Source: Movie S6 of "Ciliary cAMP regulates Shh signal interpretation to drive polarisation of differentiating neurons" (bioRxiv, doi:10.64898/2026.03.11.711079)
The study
The authors electroporate chick embryo neural tubes, culture living slices of the embryonic trunk, and film newborn neurons as they differentiate. They test what cAMP in the primary cilium, and the Shh signalling modulators Smo and GPR161, do in this process.

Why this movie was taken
It is the carrier control (DMSO) for neurons imaged in the Smo agonist SAG. The differentiating neuron expresses cilium-targeted cADDis (green), a cAMP sensor whose green fluorescence becomes dimmer as cAMP rises, and mKate2-GPI (magenta), which labels cell membranes. Neurogenin-2 was added to the electroporation to promote neuronal differentiation. The upper panel shows both channels merged; the lower panel appears to show the same field with cADDis alone. Widefield z-stacks of 40 to 50 sections, 1.5 µm apart, were generally taken every 10 min for this type of imaging. The printed clock runs from 2:10 to 6:00, most likely hours:minutes. No scale bar is visible in the frames supplied.

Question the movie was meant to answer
In a control neuron, does the ciliary cADDis signal change over time, and if so, when and where is the cilium at that point?

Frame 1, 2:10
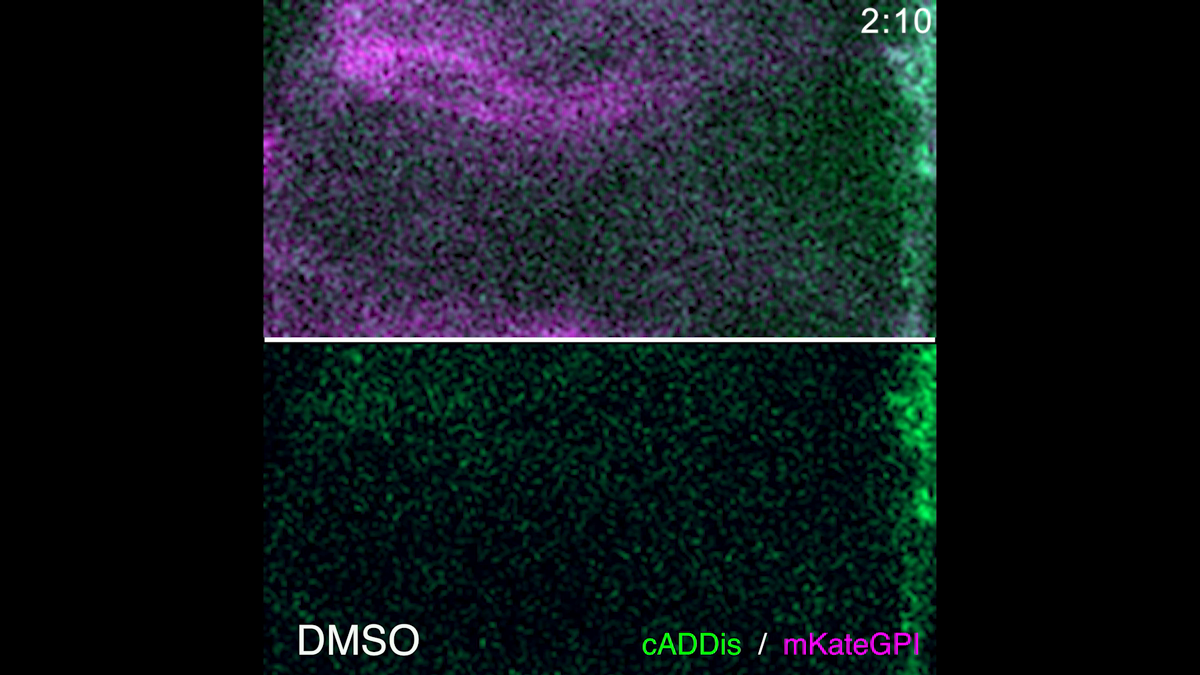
A newborn spinal neuron is leaving the neuroepithelium, and the experiment follows cAMP in its primary cilium as it does so. Progenitors span the neural tube wall, with their cilia projecting into the lumen at the apical surface. Earlier work in chick showed that neurons detach by apical abscission, shedding most of the ciliary membrane but keeping an Arl13b-positive particle at the process tip, from which a cilium is rebuilt during withdrawal. GPR161, mostly absent from the cilia of still-attached neurons, enters this rebuilt cilium (PMC7252506). In other cells ciliary GPR161 sustains cAMP production; Shh lets active Smo accumulate in the cilium and GPR161 leave, lowering cAMP (PMC7017137). DMSO leaves that pathway undriven by SAG, giving the baseline. Because cADDis dims as cAMP rises, a fading cilium could mean rising cAMP, but also sensor loss, ciliary shortening or drift out of focus.

At 2:10, mKate2-GPI outlines a broad elongated region, probably the neuron's soma and part of its process. Fainter mKate2-GPI seems to continue from it to the dense cADDis band, probably the apical surface where many cilia crowd together. It meets the band at a small bulge carrying both labels, so the neuron may still reach the lumen, although out-of-focus membrane could look the same. I cannot separate a cilium of this cell from the band, so its ciliary cAMP cannot yet be judged.

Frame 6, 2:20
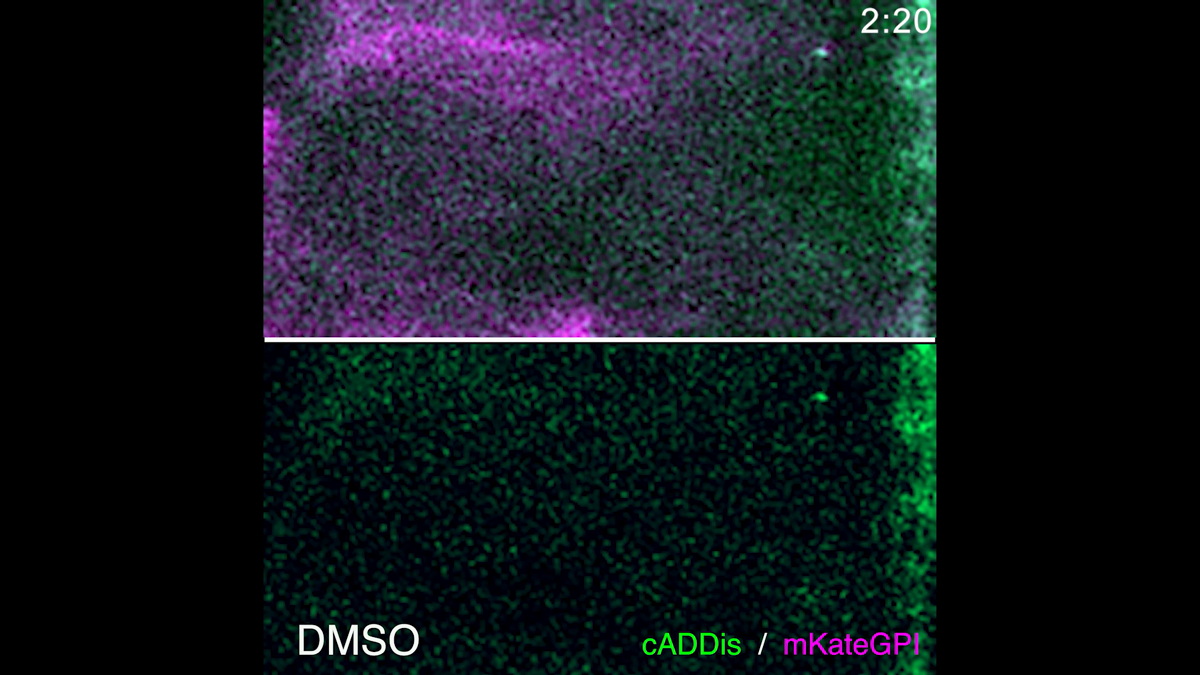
The neuron has probably just let go of the lumen and begun withdrawing its apical process, with its cilium now separate from the ciliated apical band. A compact cADDis spot has appeared just basal to the band within one 10-minute interval, carrying mKate2-GPI as a small patch of ciliary or process-tip membrane should. Faint, tapering mKate2-GPI leads from the labelled cell region toward it, with a weak stretch just before the spot, while the label that joined this path to the band at 2:10 has largely gone. This fits a retained ciliary particle carried on a freshly released process tip, the step described in earlier chick work (PMC7252506). The act of detachment falls between time points, and a cilium moving into focus, or a shed membrane fragment, would look similar.

Its brightness cannot yet be read as low cAMP. New delivery of sensor to a growing cilium would also brighten it, so the useful test is whether this same spot persists and then dims. The main mKate2-GPI-labelled cell region has shifted only slightly and still lies well basal to the lumen.

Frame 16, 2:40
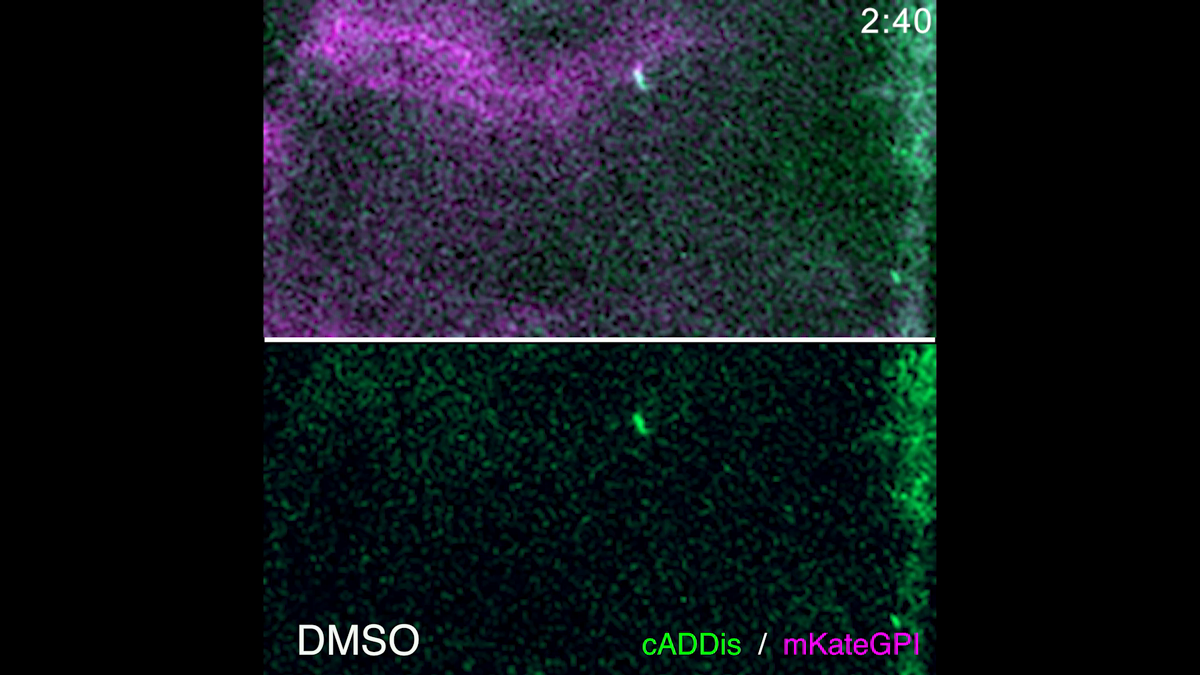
The neuron is withdrawing its apical process, carrying the cilium away from the lumen toward the cell body. The cADDis- and mKate2-GPI-positive spot moves basally in both 10-minute steps, further in the second, and its distance from the ciliated apical band roughly triples. The faint mKate2-GPI process also shortens: at 2:30 it tapers from the labelled cell region to the cilium and a little beyond, and by 2:40 its lumen-side end has drawn back. At 2:40 the cilium sits beside this membrane rather than at its far end, so either it is not at the very tip or part of the label belongs to another cell. Such shared, directed travel favours a cilium on a retracting process over a shed fragment. Actomyosin contraction probably helps pull the process in, though nothing here reports it.

The ciliary cADDis signal has more than doubled since 2:20, and by 2:40 the cilium is more rod-like and has swung across its direction of travel. Regrowth is expected, since rebuilt cilia lengthen during withdrawal (PMC7252506), but sensor delivery, a cAMP fall, or better focus and orientation could each contribute. No dimming yet suggests rising ciliary cAMP. A separate cADDis spot beside the apical band probably belongs to another cell.

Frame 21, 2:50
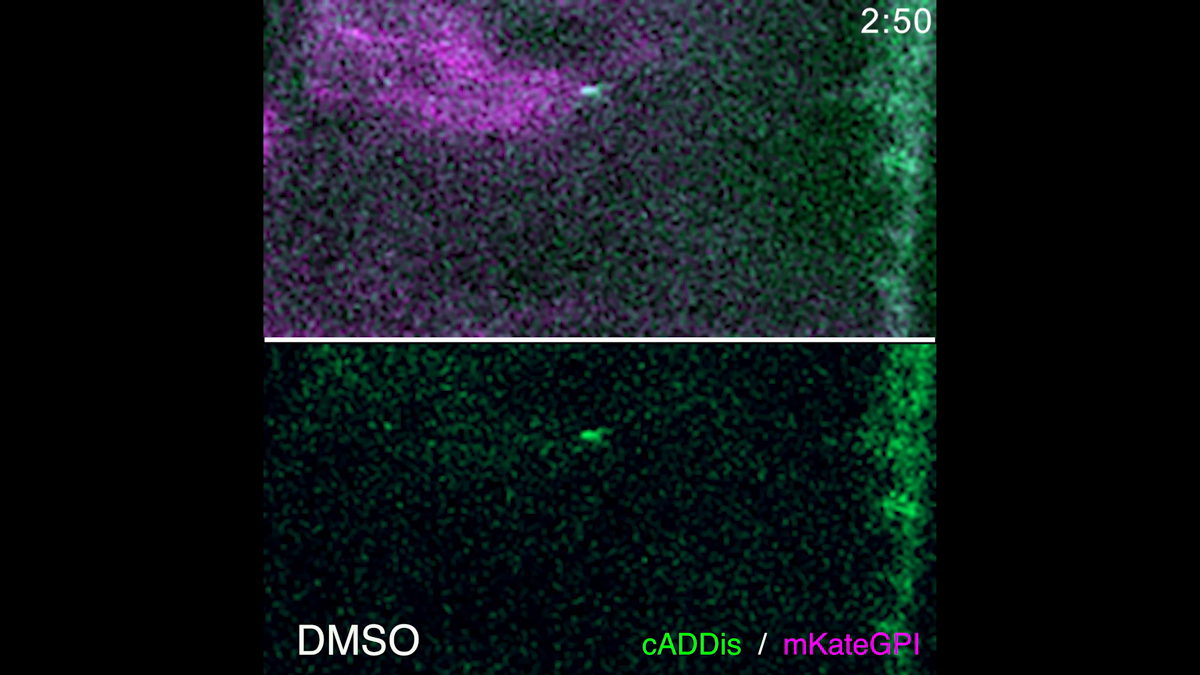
The neuron still appears to be drawing its cilium in toward the cell body, but more slowly. The cADDis- and mKate2-GPI-positive rod moves basally again, by less than half the previous step, and now sits right at the apical-facing end of the main mKate2-GPI-labelled region. That contact strengthens the case that this cilium belongs to the labelled neuron and that its process has shortened. A faint patch of mKate2-GPI still lies a little further toward the lumen but has itself drawn back since 2:40; it could be the last of the process or another cell's membrane. The label at the cilium's end of the cell is broader and stronger, probably because retracting membrane is gathering there, although a shift in focus could look the same.

The cilium has turned to lie along the line of withdrawal, its fainter end trailing toward the lumen, so it seems free to pivot on its base. Its cADDis signal remains distinct and not clearly dimmer, giving no sign yet of a large cAMP rise. The separate spot beside the apical band is gone, a reminder that a cilium can leave focus within 10 minutes.

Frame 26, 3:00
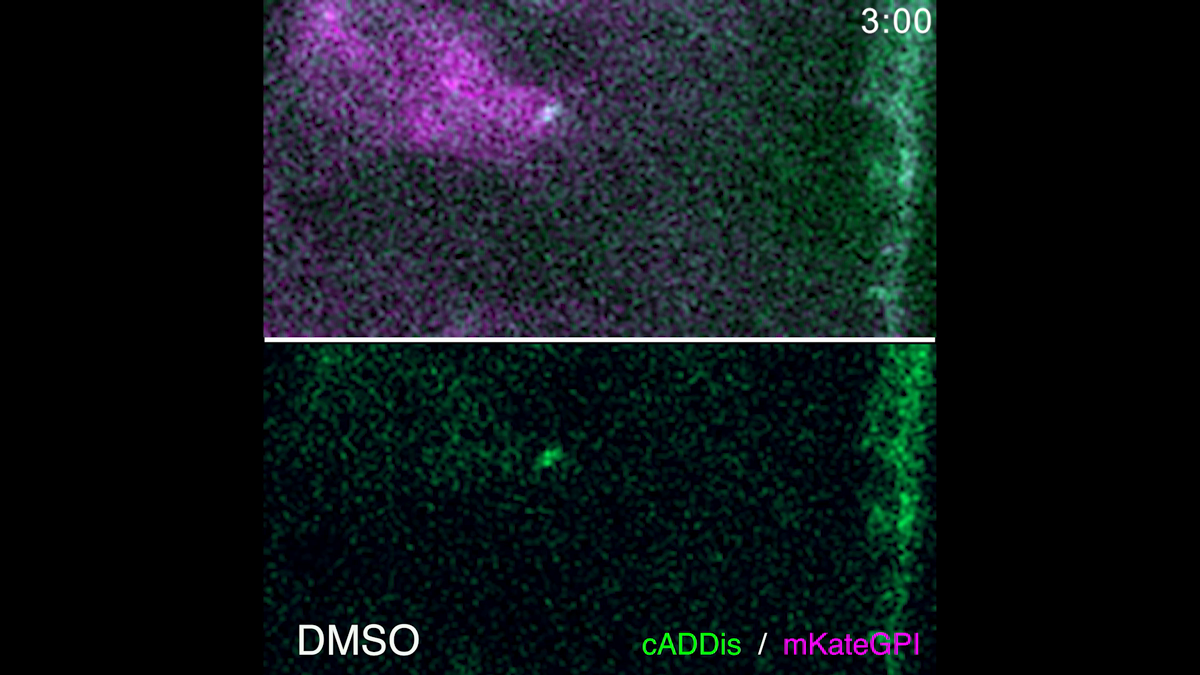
The neuron now carries its cilium on the blunt apical-facing end of the cell, so the cilium and cell end are retreating basally as one unit. The cADDis rod has moved basally again, with some sideways drift, and the front of the mKate2-GPI-labelled region has drawn back with it; the faint mKate2-GPI that lay on its lumen side is no longer traceable. This shared movement is better evidence than contact alone that the cilium belongs to this neuron. The labelled end is also thicker and brighter, consistent with a shortening process being absorbed into the cell body, probably by cortical contraction and membrane retrieval. Better focus on the cell could contribute.

The cilium has tilted obliquely, and its cADDis signal is more diffuse, with a somewhat lower peak. Its summed light is no lower than at 2:50, so tilt or slight defocus has spread the signal, and there is no sign of a cAMP rise. The cilium's whiter look in the merge partly reflects overlap with strong mKate2-GPI membrane, so it says little about cAMP.

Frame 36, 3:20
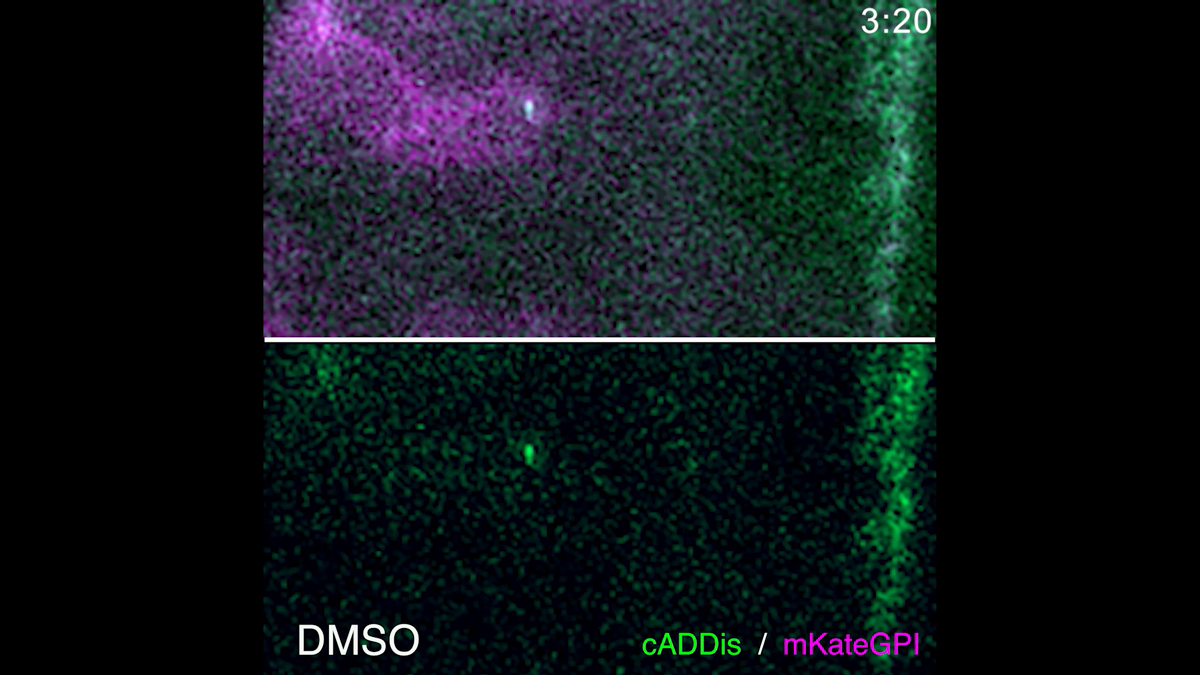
The neuron has nearly stopped drawing its cilium basally. Over these 20 minutes the cilium makes only two small basal steps, and part of that is drift shared with the apical band. It remains at the apical-facing end of the cell, now slightly inside the diffuse mKate2-GPI edge rather than at its very tip. Most of the process has probably been taken up by now, leaving the cilium on a blunt cell end, although its attachment cannot be resolved.

Ciliary cADDis shows no sustained dimming. The cilium was faint, elongated and turned across the withdrawal axis at 3:10, then compact and bright again at 3:20. This recovery weakens the suggestion at 3:00 that a cAMP rise was beginning; pivoting or focus explains the dip more simply, though a brief cAMP change remains possible. The compact form could reflect a more end-on view or shortening.

The mKate2-GPI signal in the cell has also weakened and spread, giving no further support for continuing membrane accumulation there.

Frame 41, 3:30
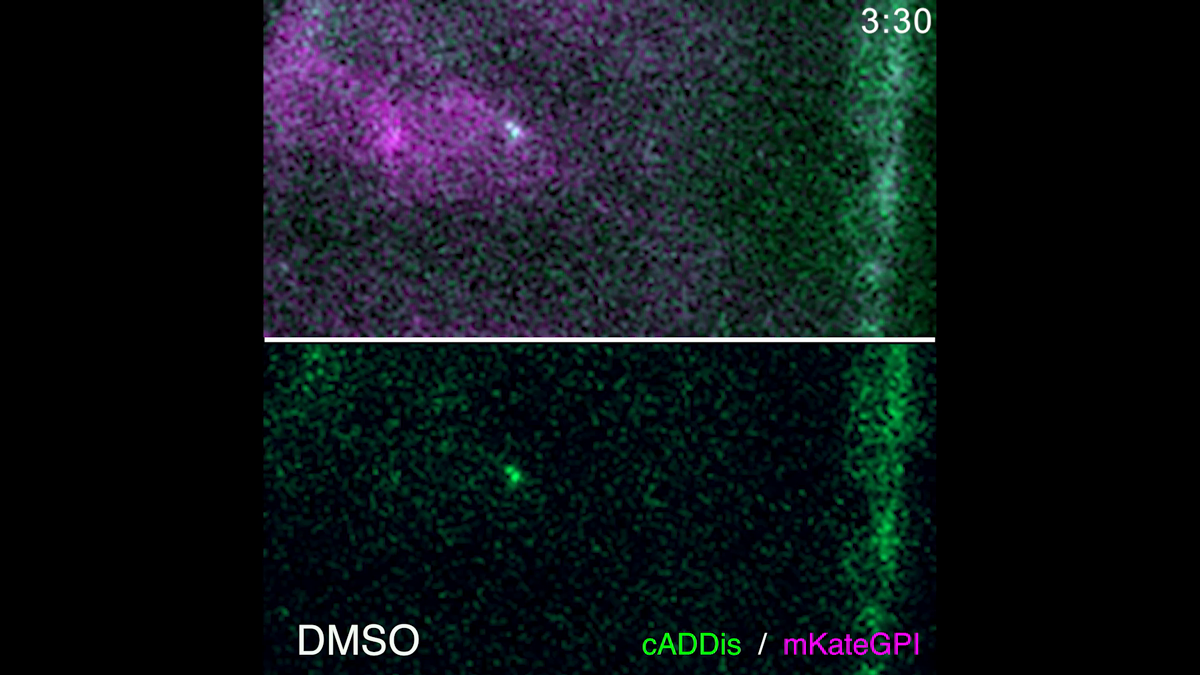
The neuron has stopped withdrawing its cilium, at least for this interval. The cilium moves basally and sideways, but a spot in the apical band appears to shift by nearly the same amount, so most of this is drift of the slice. The mKate2-GPI-labelled cell body now extends slightly beyond the cilium toward the lumen, with the cilium near its edge. The cell end has probably rounded or spread around the ciliary base, though the cilium could also lie above or below that membrane. A brighter mKate2-GPI patch farther basally may be folded or gathered membrane where the cell narrows, or simply a part in better focus.

Ciliary cADDis now forms two touching spots along an oblique axis, with a slightly lower peak than at 3:20. A tilted or bent cilium explains this most simply; shedding of a tip fragment is possible only if the spots later separate. With the light spread over more area, this is not clear evidence of rising cAMP.

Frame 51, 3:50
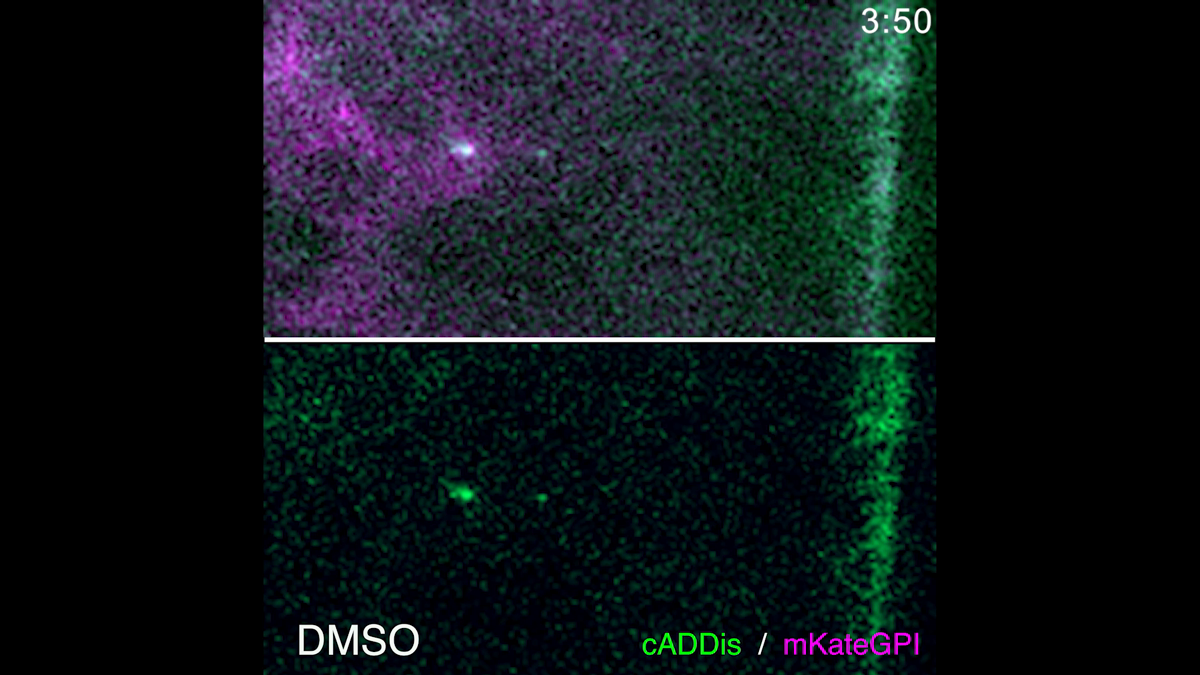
The neuron has resumed its basal withdrawal, so the stop I described at 3:30 was a pause. Its cilium moves basally in both 10-minute steps while the apical band hardly shifts, so drift cannot explain it. The apical-facing front of the mKate2-GPI-labelled region draws back too by 3:50, again suggesting that cell end and cilium travel together. Label also spreads sideways at 3:40, then by 3:50 forks basally around a darker gap. This could be the soma reshaping or sending out a process, but a second labelled cell coming into view is equally possible.

Ciliary cADDis dims at 3:40, then recovers at 3:50 as a bright, elongated signal, so no lasting cAMP rise is evident; tilt or focus could explain the dip. A small cADDis spot with little mKate2-GPI now lies on the lumen side of the cilium. It could be shed ciliary tip or another cell's cilium, but no separation was seen.

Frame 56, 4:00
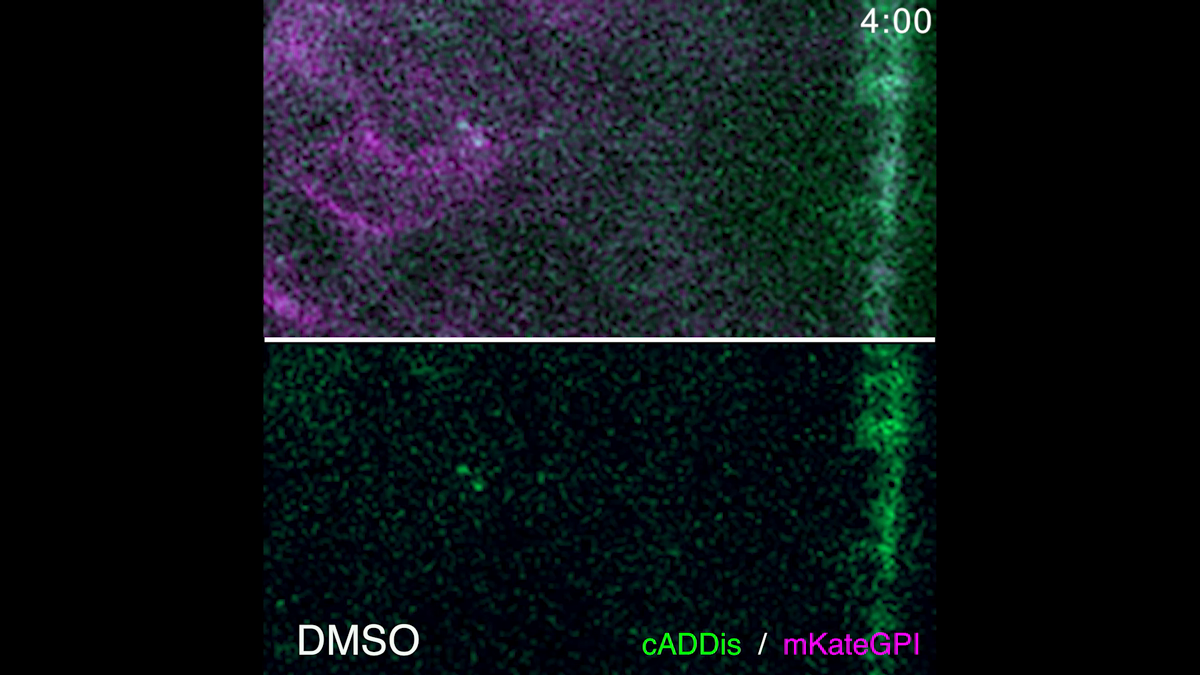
The neuron has paused its withdrawal again, and its ciliary cADDis is now clearly dimmer, by nearly half. The small shift of the cilium toward the lumen is about that of the apical band, so it is probably drift.

The cilium has resolved into two weak spots along an oblique axis, both carrying some mKate2-GPI. They could be the two ends of one tilted or bent cilium, or a tip fragment beginning to separate; the single elongated signal at 3:50 favours the first. A cAMP rise would dim the sensor like this, and the apical band keeps most of its brightness, which argues against general bleaching. But mKate2-GPI, which does not sense cAMP, falls at the cilium by about the same fraction, and the small lumen-side spot fades too. A tilt or a change of focus therefore explains this dip better than a cAMP rise.

mKate2-GPI now shows a thin membrane edge on the basal side, suggesting a broad soma with the cilium near its apical-facing end. The fork I described at 3:50 may partly have been this outline out of focus, rather than a new process.

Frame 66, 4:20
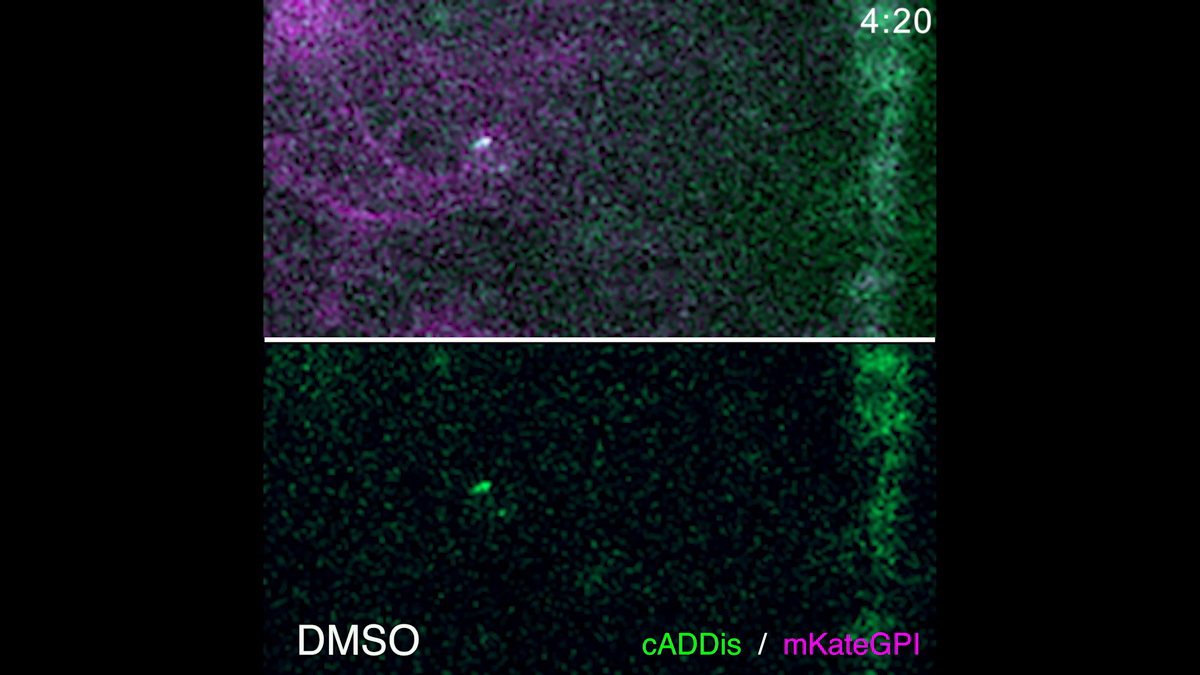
The neuron has regained a bright ciliary cADDis signal, so the dimming at 4:00 was transient and is not evidence of a lasting cAMP rise. The cilium is a single elongated signal at 4:10 and still bright at 4:20, now tilted the other way. mKate2-GPI at the cilium recovers with cADDis at 4:10, so pivoting in and out of focus explains this best, though a brief cAMP pulse remains possible.

Basal withdrawal has not resumed: the cilium ends slightly nearer the apical band, by a distance small enough for rotation to account for much of it. A faint cADDis spot lies beside the cilium, on its lumen side, at 4:20. It could be a shed tip or another cell's cilium, but it was not distinct at 4:10, so no shedding can be claimed.

mKate2-GPI now marks two roughly concentric edges, so the soma looks like a crescent curved around a rounded dark zone, with the cilium where the inner edge reaches the cell's apical-facing end. The dark zone lies outside the weakly labelled band between the edges and is probably an unlabelled neighbour that the neuron is wrapped against. The band between the edges is probably the cell's interior and may account for the darker gap in the 3:50 fork.

